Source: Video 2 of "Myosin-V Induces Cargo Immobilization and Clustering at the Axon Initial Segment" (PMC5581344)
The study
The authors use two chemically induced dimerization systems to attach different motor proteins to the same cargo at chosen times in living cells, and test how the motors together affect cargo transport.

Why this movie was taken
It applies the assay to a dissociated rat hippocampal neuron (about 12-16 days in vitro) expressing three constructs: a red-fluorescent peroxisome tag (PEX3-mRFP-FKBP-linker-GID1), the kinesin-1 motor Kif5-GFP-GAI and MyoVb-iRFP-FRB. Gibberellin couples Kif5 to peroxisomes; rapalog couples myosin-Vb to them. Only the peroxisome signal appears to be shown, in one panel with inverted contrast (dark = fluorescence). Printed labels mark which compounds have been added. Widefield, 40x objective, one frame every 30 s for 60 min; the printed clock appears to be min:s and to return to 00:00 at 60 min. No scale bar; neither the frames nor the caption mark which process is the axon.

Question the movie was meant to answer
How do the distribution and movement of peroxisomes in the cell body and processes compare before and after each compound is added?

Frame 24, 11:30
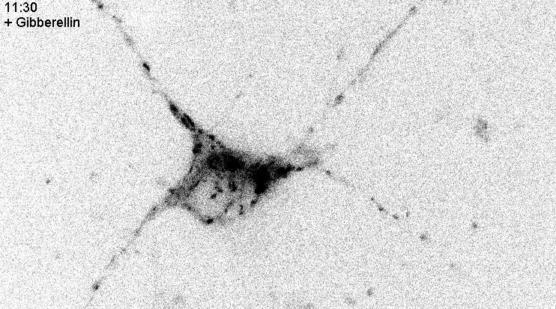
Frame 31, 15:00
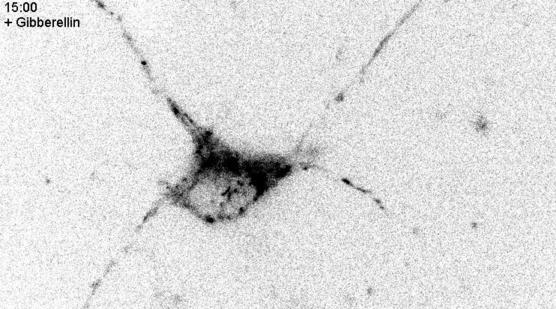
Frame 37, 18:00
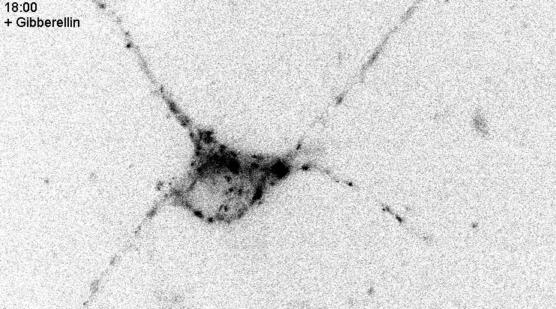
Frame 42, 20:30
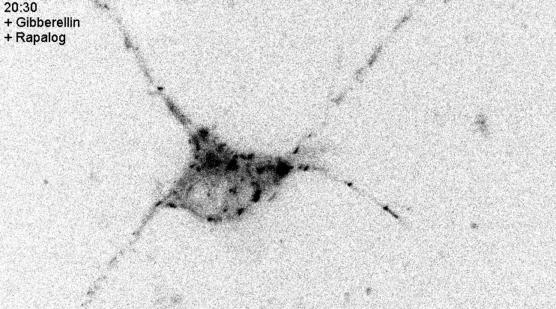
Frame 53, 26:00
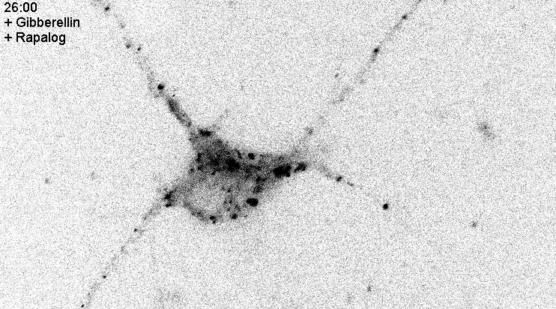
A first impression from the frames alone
The change of state begins about two minutes before rapalog is printed. Seen: during the gibberellin-only interval the axonal leaders stop gaining ground (16:30-18:00). Between 17:00 and 18:00 the blurred somatic mass breaks into clumps, and a compact plug forms at the axon entrance. The rapalog label appears only at 20:00. Established: myosin-V can halt and cluster cargo in the proximal axon, so these features would normally be credited to it. Inference: Kif5 coupling alone may drive an initial burst that jams and clusters within about 10-12 min, through track saturation, cargo collisions at the neck or motor cross-linking. Rapalog would then stabilise an arrest that had already begun. Alternatives are a label that lags the real addition, or a focus change that exaggerates the clumping.

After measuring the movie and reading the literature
Cargo stops before the stopping drug is labelled
In one filmed neuron, kinesin-driven peroxisomes stop in the axon and cell-body cargo regroups into clumps two to three minutes before the label for the myosin-recruiting drug appears, and the film cannot tell whether the label is late or the slowdown began without the drug.

What is untested comes first. Only the logged rapalog time, or a gibberellin-only neuron filmed for an hour, could settle the cause; neither is available. The evidence is one neuron, and 0 of 2 other movies show the same early arrest.

Kinesin-1 should carry peroxisomes into the axon, and myosin-V should then hold them on actin. In this movie the holding phase seems to start too early. The first reader's observation is correct in the pixels.

The rapalog label first appears on frame 41, at 20:00. By then axonal cargo has already settled. The leading bright spot peaks on frames 35-36 and then falls back. Axon correlation rises from 0.66 to 0.86 between the blocks from frames 31 and 37, near its later 0.87-0.90; the best changepoint lies at 35-37. In the cell body, strongly dark area falls from 577 to 270 pixels between frames 35 and 37 and a plug separates at the axon entrance, with flat mean signal. A lasting anchor in the upper-left process also begins at frame 37. Debris argues against a focus jump.

The switch is not cell-wide. Two of four processes settle before the label; two do not, and the soma is at its most mobile. Of 43 persistent spots, 30 arise after the label. The axonal streak collapses into its knot about a minute after it. The dark-area step depends on threshold, and a similar soma step occurs at frame 24.

Near-simultaneous onset in axon, soma and another process fits a bath-applied compound better than a jam at the axon neck. Another neuron keeps moving to the 20-min line, and gibberellin-only COS7 cells stay mobile. A late label is therefore my first choice, at about 40%. Against it, the gibberellin label fits its response well. Kif5 alone remains possible (30%): in Video 1 gibberellin alone breaks up the dark mass and grows a tip clump, though motility drops only after rapalog. Weak rapalog-independent myosin-V coupling, or chance or cell health, take the rest.

The source paper reports the same arrest and clustering but assigns it to rapalog, and Figure 2 leaves out 15-20 min. I found no printed report of the earlier onset, within open papers only. What remains is a timing mismatch in one cell, and a caution against timing myosin-V action from this movie.

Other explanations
1. Kif5 coupling alone jams and clusters cargo; rapalog then stabilises it (about 30%). For: if the label is right only gibberellin was present. In Video 1 gibberellin alone shrinks the dark mass (about 6,900 to 2,900 px, frames 13-50) and grows a tip clump. The main axonal knot lies near a site that held a spot before any drug. The uneven response (2 of 4 processes) suits local events. Against: Video 1 loss is gradual and motility falls only after rapalog (correlation 0.93-0.94, then 0.96); Fig 1E gibberellin-only COS7 cells stay motile for 60 min; only 6.25% of neurons had axonal accumulations before rapalog; the upper-left anchor is not at the neck.

2. Weak myosin-V coupling without rapalog, expressed once Kif5 moves cargo (about 15%). For: Fig 1E gib+rapa cells look less motile than gib-only cells before rapalog and drift from about 0.80 to 0.83 (read by eye; group difference not tested). Against: the paper reports background coupling for the gibberellin system, contrary to FKBP; Rab3 with myosin-Vb and no rapalog did not cluster (different cargo).

3. Chance lull, focus change or altered cell health (about 15%). For: an earlier lull in axon motion at frames 23-27 and a comparable soma step at frame 24. Against: stable debris, and after frame 37 bright cargo remains present and fixed.

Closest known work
Nearest: PMC5581344 (source, opened). Same constructs, same arrest and clustering, assigned to rapalog. What is left as new is only the onset 2-3 min before the printed label, in one neuron.

PMC8353518 (opened at passages): rapalog-coupled KIF5C motor in hippocampal neurons raises axonal vesicle entry at 15 min; this speaks against general stalling by kinesin-1 within 12 min, though cargo and motor construct differ.

PMC6533058 (opened at passages): induced KIF5C on peroxisomes in COS7, dispersed at 30 min; no neuron or myosin-V.

PMC6139881 (opened at passages): model of kinesin-1 crowding with short-lived jams; similar idea, different scale and duration.

PMC7305210 and PMC4131108: seen in search results only.

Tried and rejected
Background steps did not mark either addition. Debris tracking for a pipetting jolt was inconclusive. One debris script and one onset script failed; the onset script was rerun as a check. Difference-of-Gaussian texture was too noisy inside the mass; over the soma it rose from 12.1 to 13.1 between frames 35 and 37, but only back to its pre-gibberellin level of about 13, so it shows regained sharpness or contrast and is not clean evidence of new clumping. Spot-onset counts show no sharp step at frame 37 or 41. Frame-difference motility in other processes was near the noise level. I withdraw my earlier wording of a cell-wide arrest: the soma and two processes do not arrest before the label.

